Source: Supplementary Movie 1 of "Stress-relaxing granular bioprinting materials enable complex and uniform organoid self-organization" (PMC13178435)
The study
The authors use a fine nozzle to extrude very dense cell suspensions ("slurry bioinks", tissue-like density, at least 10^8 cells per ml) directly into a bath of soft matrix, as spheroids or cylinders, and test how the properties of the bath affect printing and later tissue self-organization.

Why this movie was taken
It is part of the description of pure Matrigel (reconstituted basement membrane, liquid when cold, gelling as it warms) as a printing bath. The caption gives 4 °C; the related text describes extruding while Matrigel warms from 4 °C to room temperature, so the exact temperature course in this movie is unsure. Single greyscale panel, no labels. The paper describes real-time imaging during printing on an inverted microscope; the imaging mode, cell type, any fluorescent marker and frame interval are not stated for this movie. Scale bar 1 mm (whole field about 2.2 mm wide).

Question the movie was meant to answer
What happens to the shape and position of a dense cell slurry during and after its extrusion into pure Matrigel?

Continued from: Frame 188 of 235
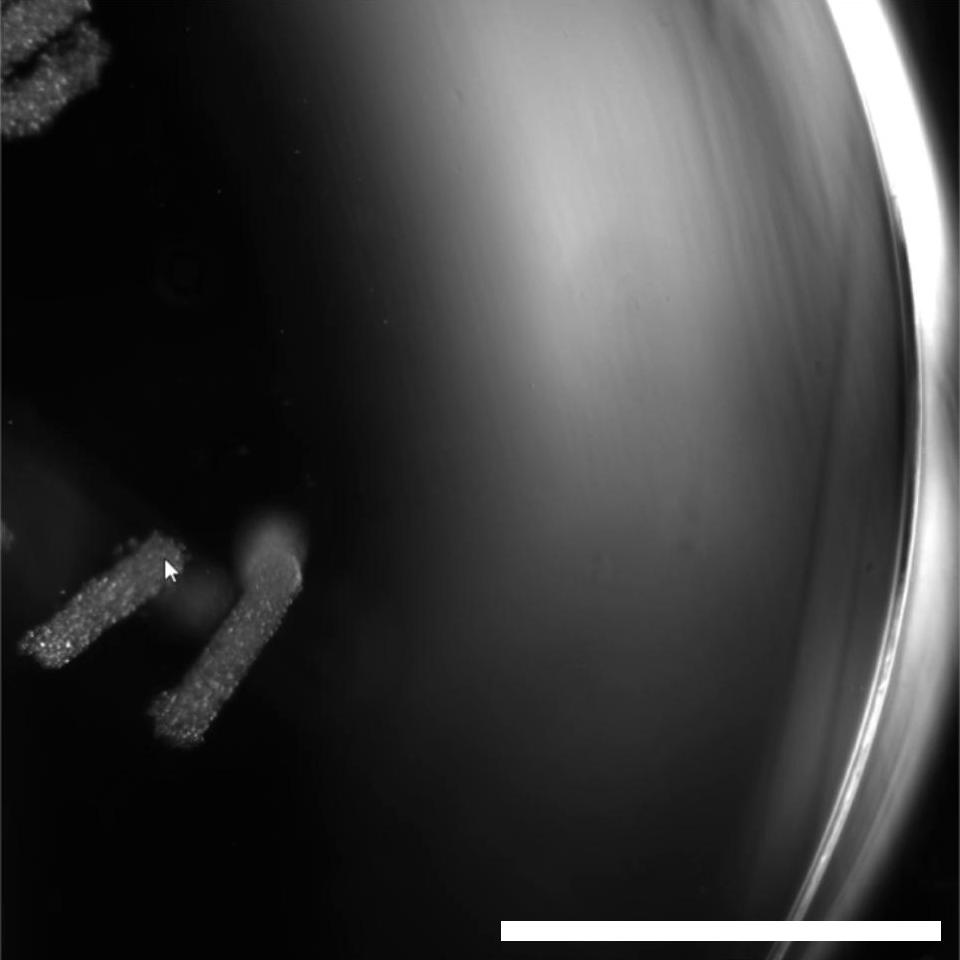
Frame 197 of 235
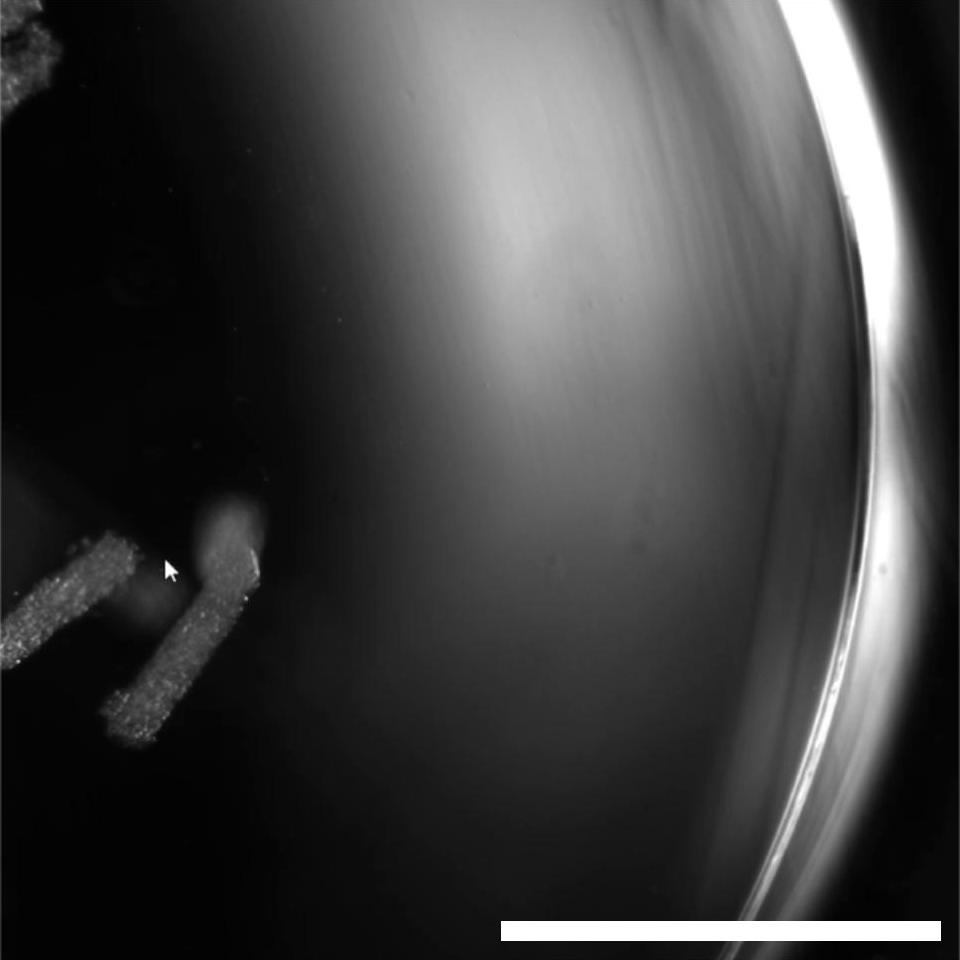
The fresh cell strand keeps toppling through a bath that still yields. The dish is first moved about 0.4 mm one way, then reversed, ending about 110 µm beyond its start, with the margin, loop and deposits carried along. Measured against the margin, the strand's far end stays put while the rim of its head creeps about 15 µm farther outward, which supports the pivot idea. Specks just beyond the head drift about 15 µm the same way, and distant specks hardly at all. This falloff is what local flow around a sinking body would produce, so the nearby Matrigel is probably still a viscous liquid or a very weak gel.

The excursion briefly brings the bent strip back as a ragged, wedge-shaped cluster of grains, sharp at the same focus as the rods. Its arms lay at different depths earlier, so it too has probably settled into the common resting layer. Its less regular form suggests that not every deposit kept a clean cylinder. No cells visibly detach.

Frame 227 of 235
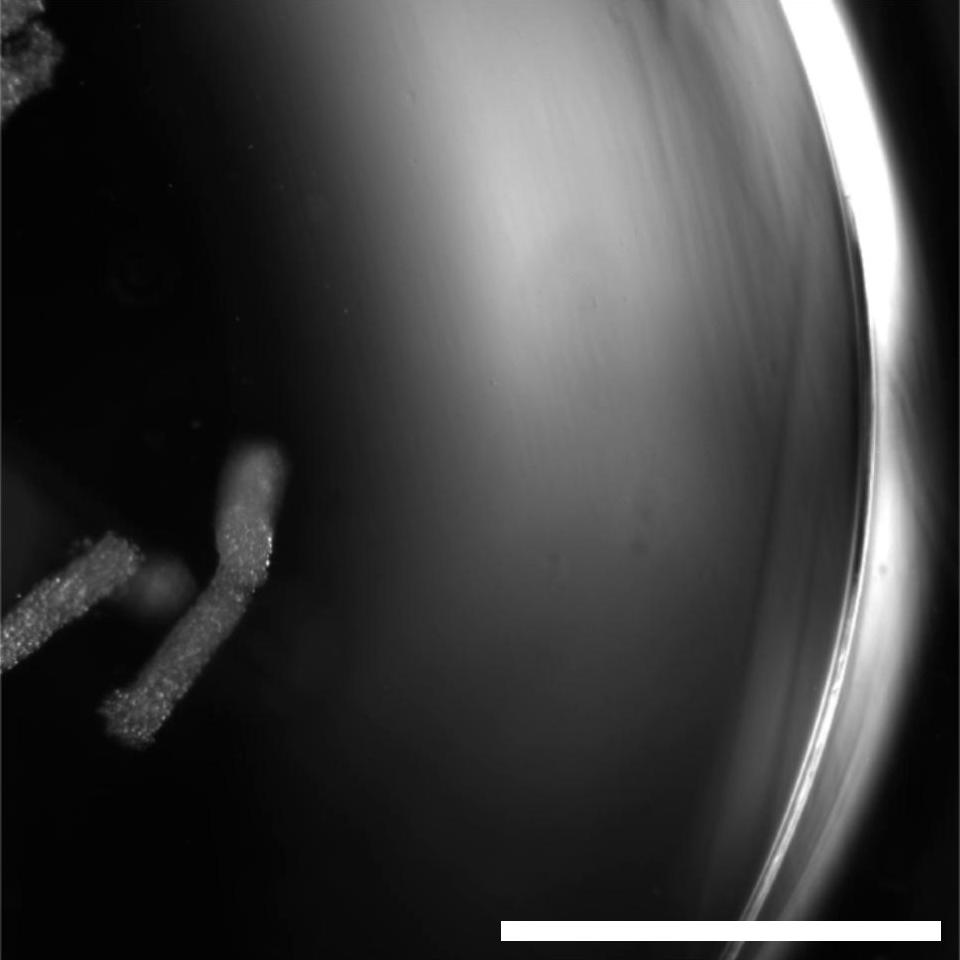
The fresh cell strand keeps falling, and it now proves to be bent rather than a straight cylinder. With the dish margin, loop and far end fixed, its blurred upper portion lengthens steadily outward: its tip moves about 140 µm and the bright-edged bend about 40 µm, without slowing. Grains become distinct progressively upward from the bend while the lower portion stays equally sharp, so the upper cells are sinking toward a fixed focal plane. The lower portion has probably come to rest while the higher one leans down from the bend, giving a projected length near 0.7 mm. The edge I called the head's rim is therefore more likely the outer side of this bend. Stretching is less likely, because the width stays near 0.13 mm and no neck forms.

Specks near the tip drift about 40–50 µm the same way, those farther off about 20–25 µm and distant ones 10 µm or less, so the Matrigel is still yielding locally. Beside the older rod, the round blurred body becomes clearer and shifts about 25–30 µm. It lies where the granular cluster was seen high between the strands, once dish movements are allowed for, so it is probably that cluster, still sinking. The packing holds well enough to bend without visibly breaking, but the bath does not hold the printed position.

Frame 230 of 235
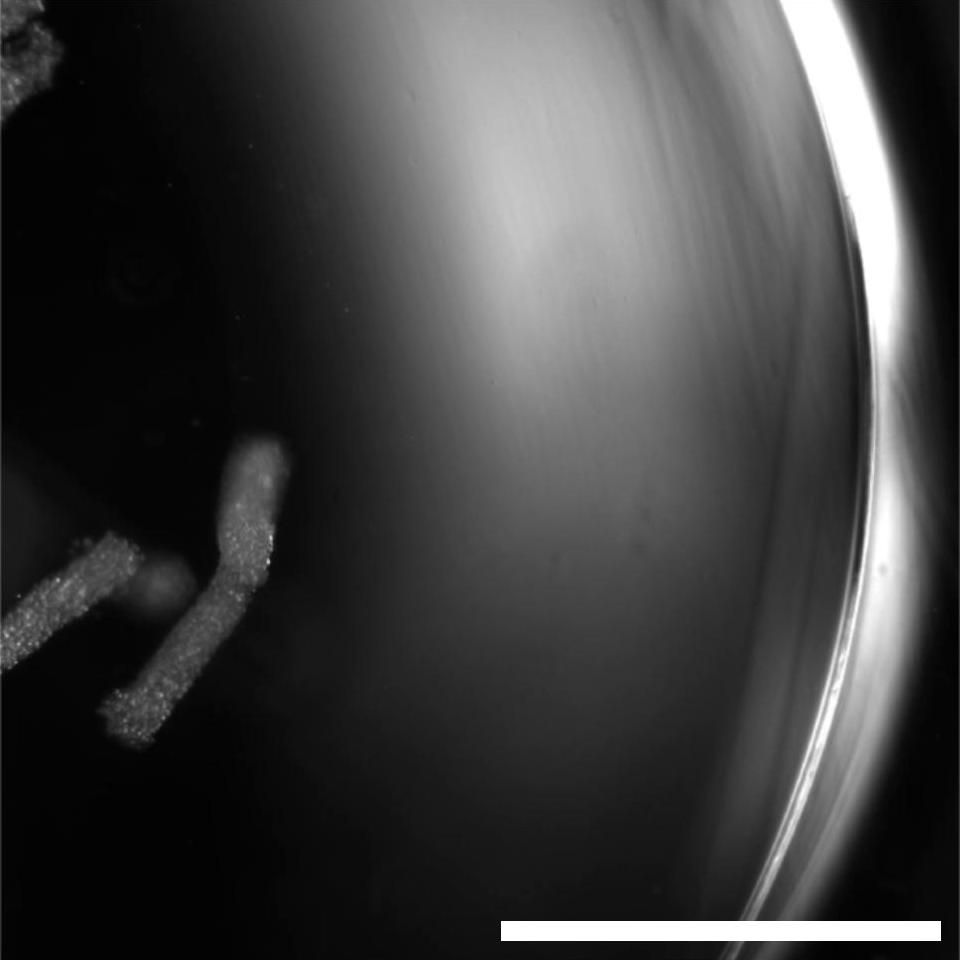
The upper part of the fresh strand is still leaning down onto the resting layer, at about the same pace as before. With the dish margin, loop and far end fixed, its blurred tip moves about 15 µm farther outward in small, steady steps, while the bend shifts only about 5 µm. More cell-sized grains become distinct just above the bend, yet the lower portion and the older rod stay equally sharp. The upper cells are therefore probably sinking toward a fixed focal plane, which supports leaning over refocusing.

The round body beside the older rod also becomes slightly clearer without a definite sideways shift, as another upright piece sinking would. Specks near the tip move only a few micrometres, too little to measure local flow. The steady pace gives no sign that gelling Matrigel is arresting the strand, and the packed cells neither neck nor visibly detach.

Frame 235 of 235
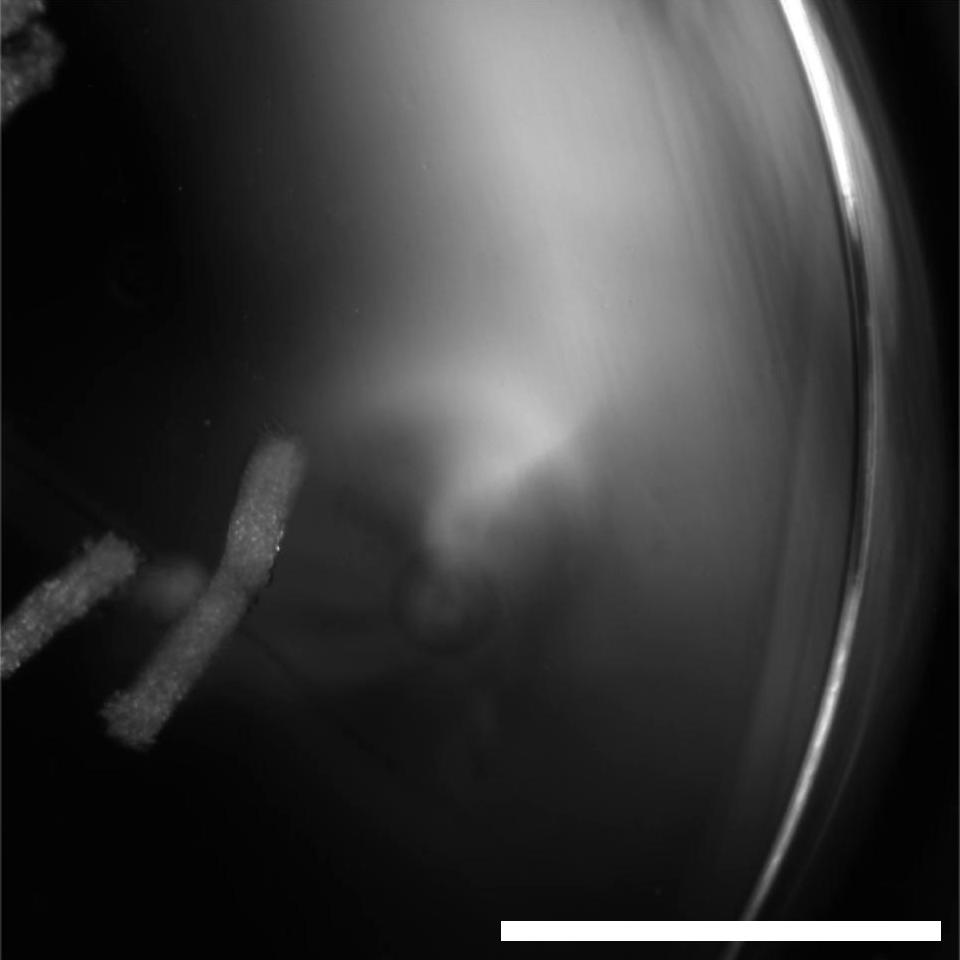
The bath is disturbed in one step as a blurred, ring-shaped body appears beyond the fresh strand with a fan of altered light, probably the nozzle returning end-on for another deposit. Specks at several places in the Matrigel shift about 20–30 µm toward the margin, while the loop, older rod and margin stay nearly put. The matrix therefore shears over a resting layer, as liquid or very weakly gelled Matrigel would. The fresh strand's tip swings about 30 µm the same way and its bend opens, while the lower portion stays anchored. The lower grains blur as the tip clears, so focus also changed.

Over the four frames that follow, the nozzle stays put and no slurry emerges, but the strand is not still: its tip creeps roughly another 15 µm outward, near its earlier pace, and specks just beside it drift along while distant ones stop. The leaning therefore continues after the jolt. A faint straight line again accompanies the nozzle, making a tear less likely than an optical edge. Overall, packing preserves ragged cylinders, but the bath lets the strands topple, bend and be displaced, and no gelation strong enough to hold them is seen.

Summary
A dense cell slurry holds together through close packing and weak early adhesion, while its position depends on whether the Matrigel around it can bear load. No frame interval is given, so times are frame numbers. Earlier deposits are already present at frame 1. From about 44 to 72, the disc beside them slowly becomes an oval, and by 145 it is a flat rod, so it was probably an upright strand that toppled, helped by matrix displaced during printing. The nozzle appears by 74, slurry emerges by 89, and a second burst forms a strand about 0.35 mm long by 106. As the nozzle lifts, the strand's far end draws back about 0.1 mm; the nozzle leaves the bath between 119 and 120, and the matrix shifts back. From about 130 the strand tips over. Both ends slide apart at first; its far end comes to rest near 171, and the upper part keeps leaning through 235, while specks near it drift along and distant ones barely move. By 227 it is bent but keeps its width near 0.13 mm. A granular cluster seen high between the strands (121–125) also seems to sink. At 231 the nozzle probably returns, shearing the bath and swinging the strand's tip. The large common shifts at 39, 44, 151, 175 and 197 are dish movements.

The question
The movie answers partly. The slurry leaves the nozzle as a coherent cylinder (89–119) and stays packed, with ragged edges and few loose cells (145, 175). Its position and orientation are not held: the fresh strand topples and bends (130–235), the older one ends up flat (72–145), and nozzle activity displaces the bath (74, 120, 231). This fits liquid or very weakly gelled Matrigel with little yield stress. In the paper's Supplementary Movie 2, spheroids printed into MAGIC matrix instead keep a regular grid as the nozzle comes and goes, though deposit shape and timing differ there. Depth is inferred from focus and projected length, since refocusing is frequent. Temperature and frame interval are unknown, so the movie cannot give a sinking speed or show when gelation begins.

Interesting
First, the fresh strand bends without necking or visibly breaking (227–235). Early adhesion may already resist separation, although packing and slow bath flow could suffice. I am fairly sure of the bend, unsure of its cause. Printing with calcium chelation or cadherin-blocking antibody, and with inert cell-sized beads, would test this.

Second, the loop's two arms keep a gap between them (145, 175) with no visible fusion. Cold may slow adhesion and cortical contraction, a Matrigel film may separate the arms, or the movie may simply be too short. The gap is clear; the explanation is a guess. Longer imaging at 37 °C, with labelled laminin, would distinguish these.

Third, the loop, and later the strand's far end, stay put while specks nearby move (74, 171–235). They may rest on the floor, or lie in a layer that gels earlier where it is warmer. I favour the floor, with moderate confidence. Tracking fluorescent beads in depth while recording local temperature would decide.

